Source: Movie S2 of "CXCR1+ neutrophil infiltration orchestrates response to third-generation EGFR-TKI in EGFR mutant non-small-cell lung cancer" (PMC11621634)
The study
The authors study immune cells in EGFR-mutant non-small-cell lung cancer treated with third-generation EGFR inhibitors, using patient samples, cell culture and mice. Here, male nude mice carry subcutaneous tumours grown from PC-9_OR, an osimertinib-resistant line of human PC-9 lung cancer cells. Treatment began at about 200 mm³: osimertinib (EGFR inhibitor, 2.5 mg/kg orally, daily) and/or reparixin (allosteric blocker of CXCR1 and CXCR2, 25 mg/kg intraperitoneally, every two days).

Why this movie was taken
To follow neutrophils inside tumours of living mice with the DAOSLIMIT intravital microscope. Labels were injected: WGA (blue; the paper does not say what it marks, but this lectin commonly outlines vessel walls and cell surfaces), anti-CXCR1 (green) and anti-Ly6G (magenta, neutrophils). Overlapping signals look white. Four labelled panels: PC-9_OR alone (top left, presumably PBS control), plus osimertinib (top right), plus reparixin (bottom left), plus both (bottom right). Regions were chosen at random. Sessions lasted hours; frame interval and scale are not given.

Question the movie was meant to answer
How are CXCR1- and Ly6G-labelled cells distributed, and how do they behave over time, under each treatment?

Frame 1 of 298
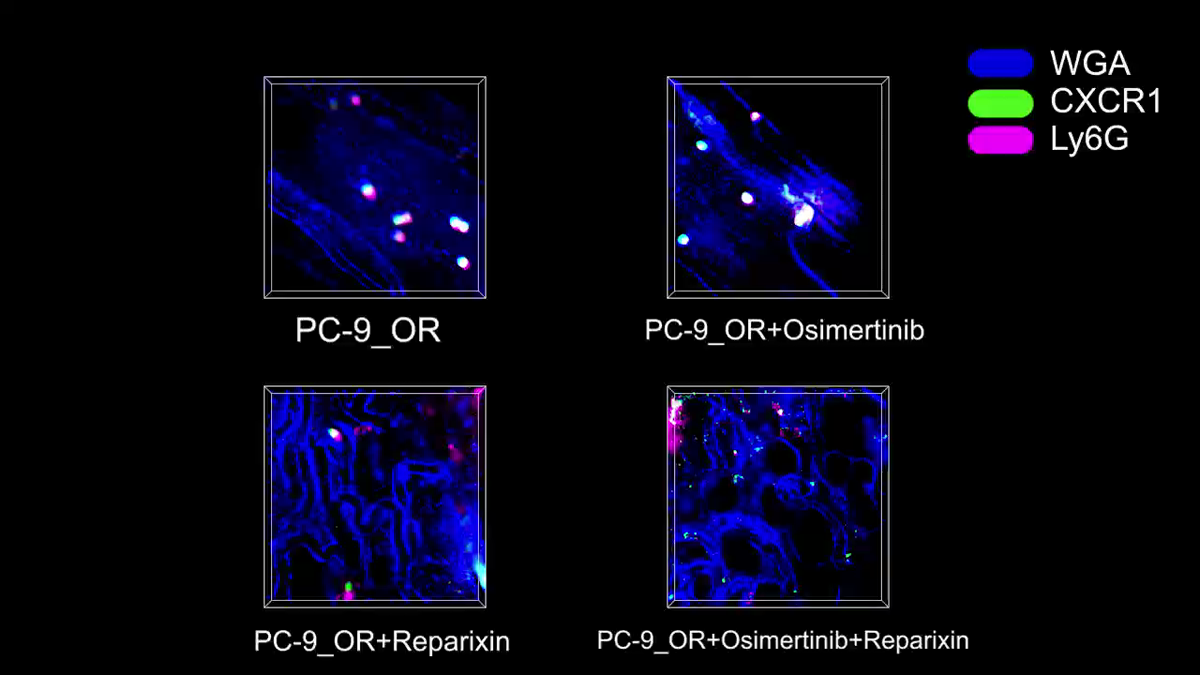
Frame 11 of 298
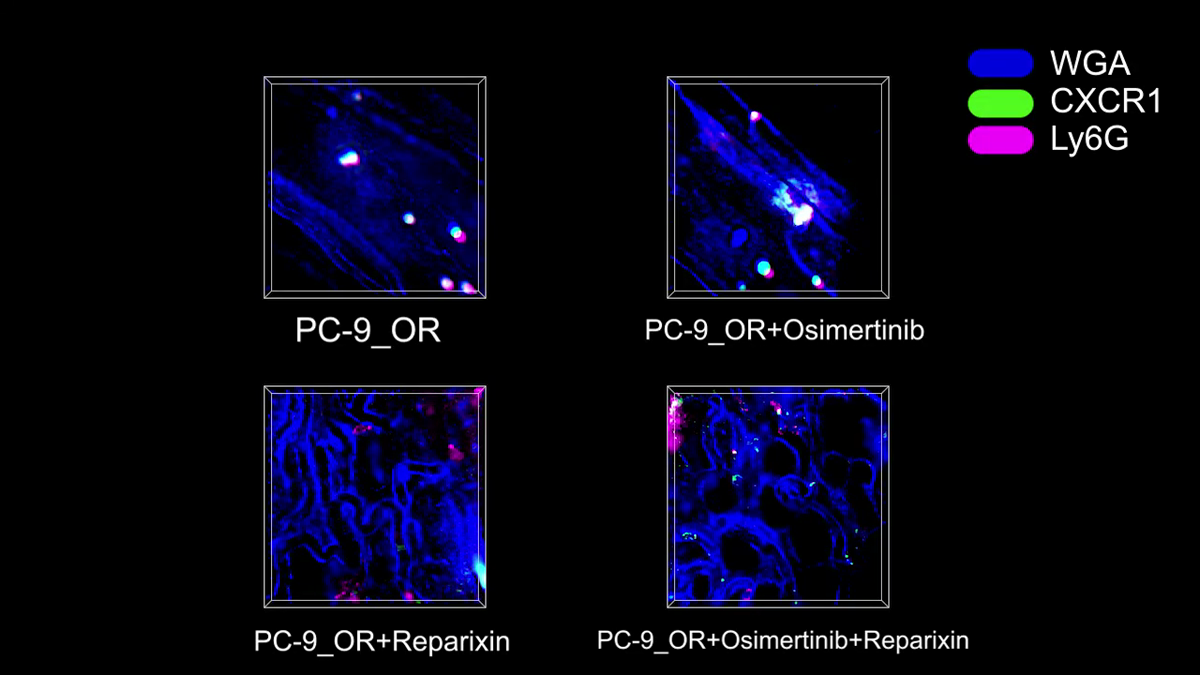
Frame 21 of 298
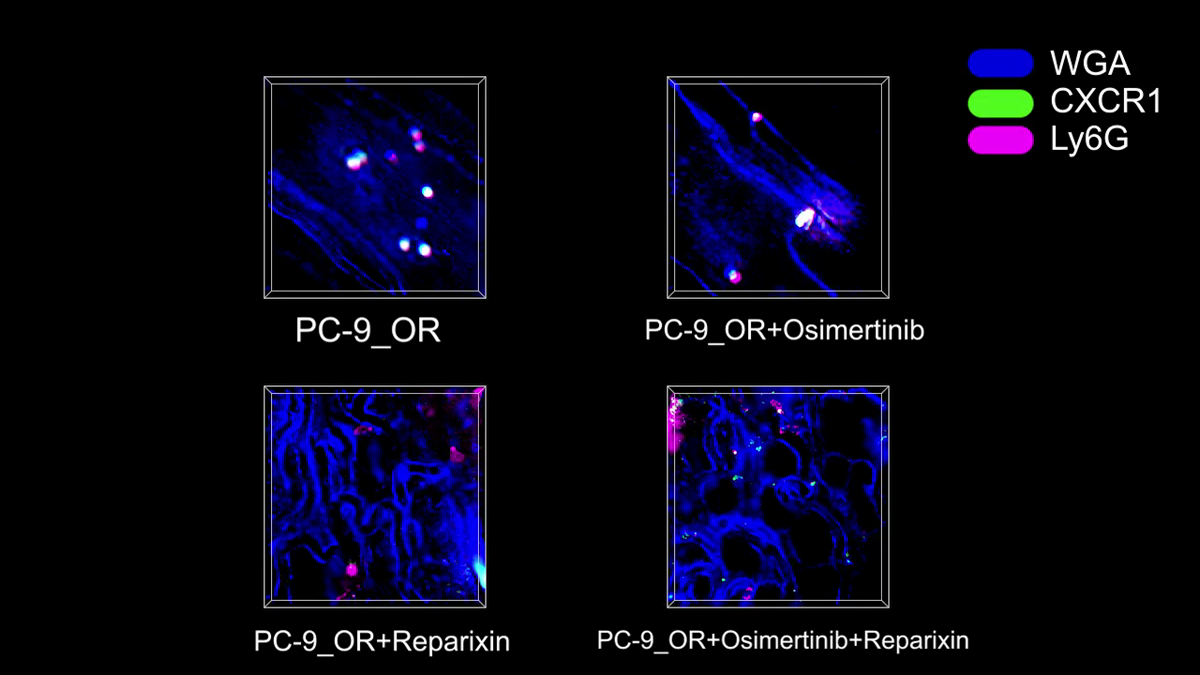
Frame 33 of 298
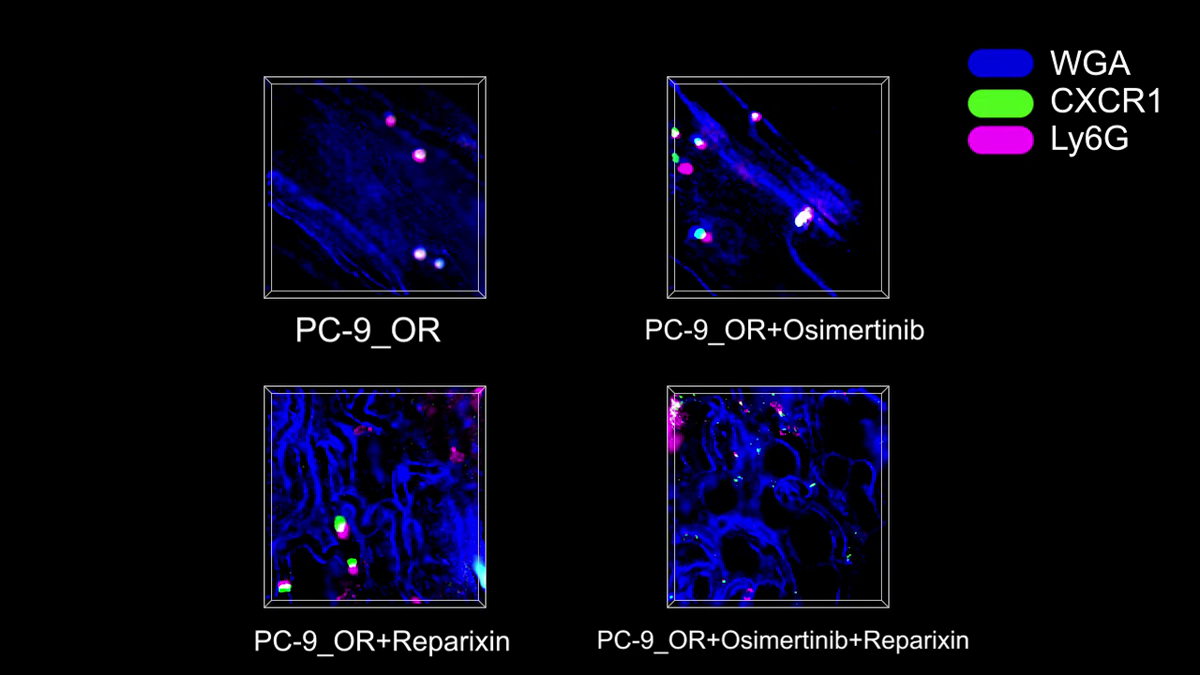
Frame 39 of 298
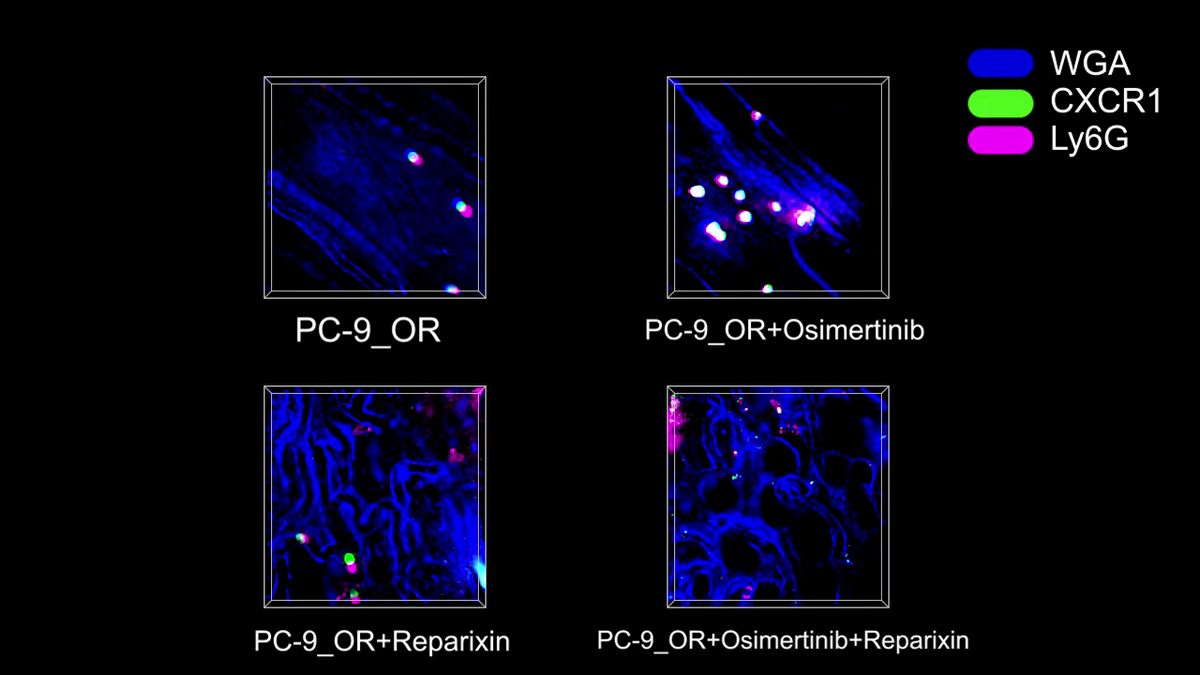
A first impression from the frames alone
Held neutrophils lose CXCR1 label while keeping Ly6G, and passing cells stay CXCR1-bright. Seen: the mass and thin-strand cell carry both labels at the start. The thin-strand cell is almost Ly6G-only by about 179-187, and the mass is nearly all Ly6G at 281-289. Free cells at 272-298 still have strong CXCR1. The brief return of CXCR1 at the mass at 298 follows a pulse coming down the strand, so it is probably a passer. Known: chemokine receptors can be internalised or shed after ligand exposure, and an antibody can speed internalisation. Inference: retention may go with local receptor loss, but cells that stay in view also receive the most light. Combination specks and stationary WGA strands dim too, so bleaching or antibody loss is the leading explanation.

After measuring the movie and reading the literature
Parked cells lose CXCR1 colour, probably by bleaching
Two parked groups of neutrophils in one tumour lost their CXCR1 colour while most of their Ly6G colour stayed and passing cells remained bright; bleaching of a fragile dye is the likelier cause, but real receptor loss was not ruled out.

The tests that would settle the cause cannot be run on this file: no dark interval, fresh antibody dose, dye swap, raw stack, or inert CXCR1 reference in the same mouse.

What is seen is real. In the osimertinib-treated PC-9_OR tumour, both persistently CXCR1-positive held objects (2 of 2) lose that label. The cell on the thin strand reaches half at about frame 76 and then nothing, while most Ly6G remains. The mass follows later because it starts above the display ceiling. Cells crossing the field show no trend in green relative to red (125 detections, rho -0.03). In Movie S1, 5 of 8 held spots lose CXCR1 selectively, all in the PBS tumour, so osimertinib is not needed; 2 lose both labels and 1 recovers.

Bleaching is my leading explanation. Green specks in the combination tumour fade, 12 of 12. Fixed WGA in the osimertinib field falls 75%, and unclipped held Ly6G falls 33-62% in the three PC-9_OR tumours where it could be measured. Two cells that settle late in S1 arrive bright and dim from their own arrival, which argues against antibody running out in the animal. The paper lists the CXCR1 antibody as PE and Ly6G as Alexa Fluor 647, with the same catalogue numbers injected; PE is the more photolabile dye by established knowledge.

Three measurements speak against a simple version. The thin-strand cell fades faster than 9 of 12 specks and 6 of 7 Ly6G-poor specks. More light in that field could explain this, as its WGA also falls most, but focus drift could too. Its green shrinks to a single dot (38 to 6 pixels) while Ly6G keeps its size. Internalisation or capping could do that; so could a black floor that leaves only the brightest point. S1 cells are mixed. Finally, S1 passers have a dim spell, so 'passing cells stay bright' holds for the S2 osimertinib and PBS tumours, not everywhere.

Cxcr1 is internalised at zebrafish wounds (PMC6856356), and IL-8 and TNF lower it on human neutrophils, so genuine loss is plausible. I put bleaching at about 75% and receptor change as main cause at about 18%.

The paper neither reports nor plots the fading. By eye, the Fig. 6i stills seem to come from different times: the osimertinib one from about frame 50, the PBS and combination ones from about 200. For these movies, held cells' CXCR1 status should be compared at matched viewing times; flow cytometry is a separate measurement.

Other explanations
A. Real CXCR1 internalisation, capping or shedding, by ligand or by the antibody: about 18% as main cause, and a smaller contribution is not excluded. For: fade begins on arrival; green collapses to a dot; faster than 9 of 12 specks; Cxcr1 internalises at zebrafish wounds; IL-8/TNF lower CXCR1. Against: specks, WGA and Ly6G fade too.
B. Systemic antibody clearance or camera drift: under 3%; no passer trend, late arrivals bright.
C. Focus drift: possible contributor to WGA loss; unlikely alone, since the same cell's Ly6G area and brightness largely hold.
D. Replacement by CXCR1-negative cells: not supported for the thin-strand cell (same place, Ly6G size steady), possible within the mass.
E. Osimertinib needed: rejected, 5 held spots in the S1 PBS tumour fade selectively.

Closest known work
Nearest: PMC6856356 (passages opened): zebrafish neutrophils internalise Cxcr1 at wounds while Cxcr2 stays. Same: CXCR1 signal changes where neutrophils gather. Differs: genetic reporter, punctate-pattern measure, ligand knockdown; here injected antibody, in mouse tumour.
PMC3334654 (passages opened): low CXCR1/2 in vasculitis proposed to retain neutrophils in vessels. Differs: human blood and in vitro.
PMC11994454 (passages opened): reports bleaching of antibody-labelled immune cells in mouse spleen under spinning disk, little with its own light-field method. Differs: no CXCR1, different microscope.
PMC3584473 (search opening only): antibody dyes differ in photostability.
Left as new: only the caution that CXCR1 status in these two movies depends on how long a cell has been watched.

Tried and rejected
Interpolated frames as cause: decay is gradual over about 54 real time points. Misplaced boxes in a check, replaced in a check. Speck list in a check caught box edges; excluded in a check. Dweller tracker in a check jumped to neighbours outside the dwell windows; those rows ignored. Shape test for internalisation: indecisive, thin-strand cell shrinks to a dot, S1 cells mixed. Same-mouse CXCR1 reference: none found. S1 PBS passers have a dim spell (green/red 0.47, 18 of 36 detections low in the fourth sixth) before returning to 0.87, so 'passers stay bright' is not universal. Literature searches for antibody-driven label loss and mouse CXCR1 antibody behaviour: no matching report.

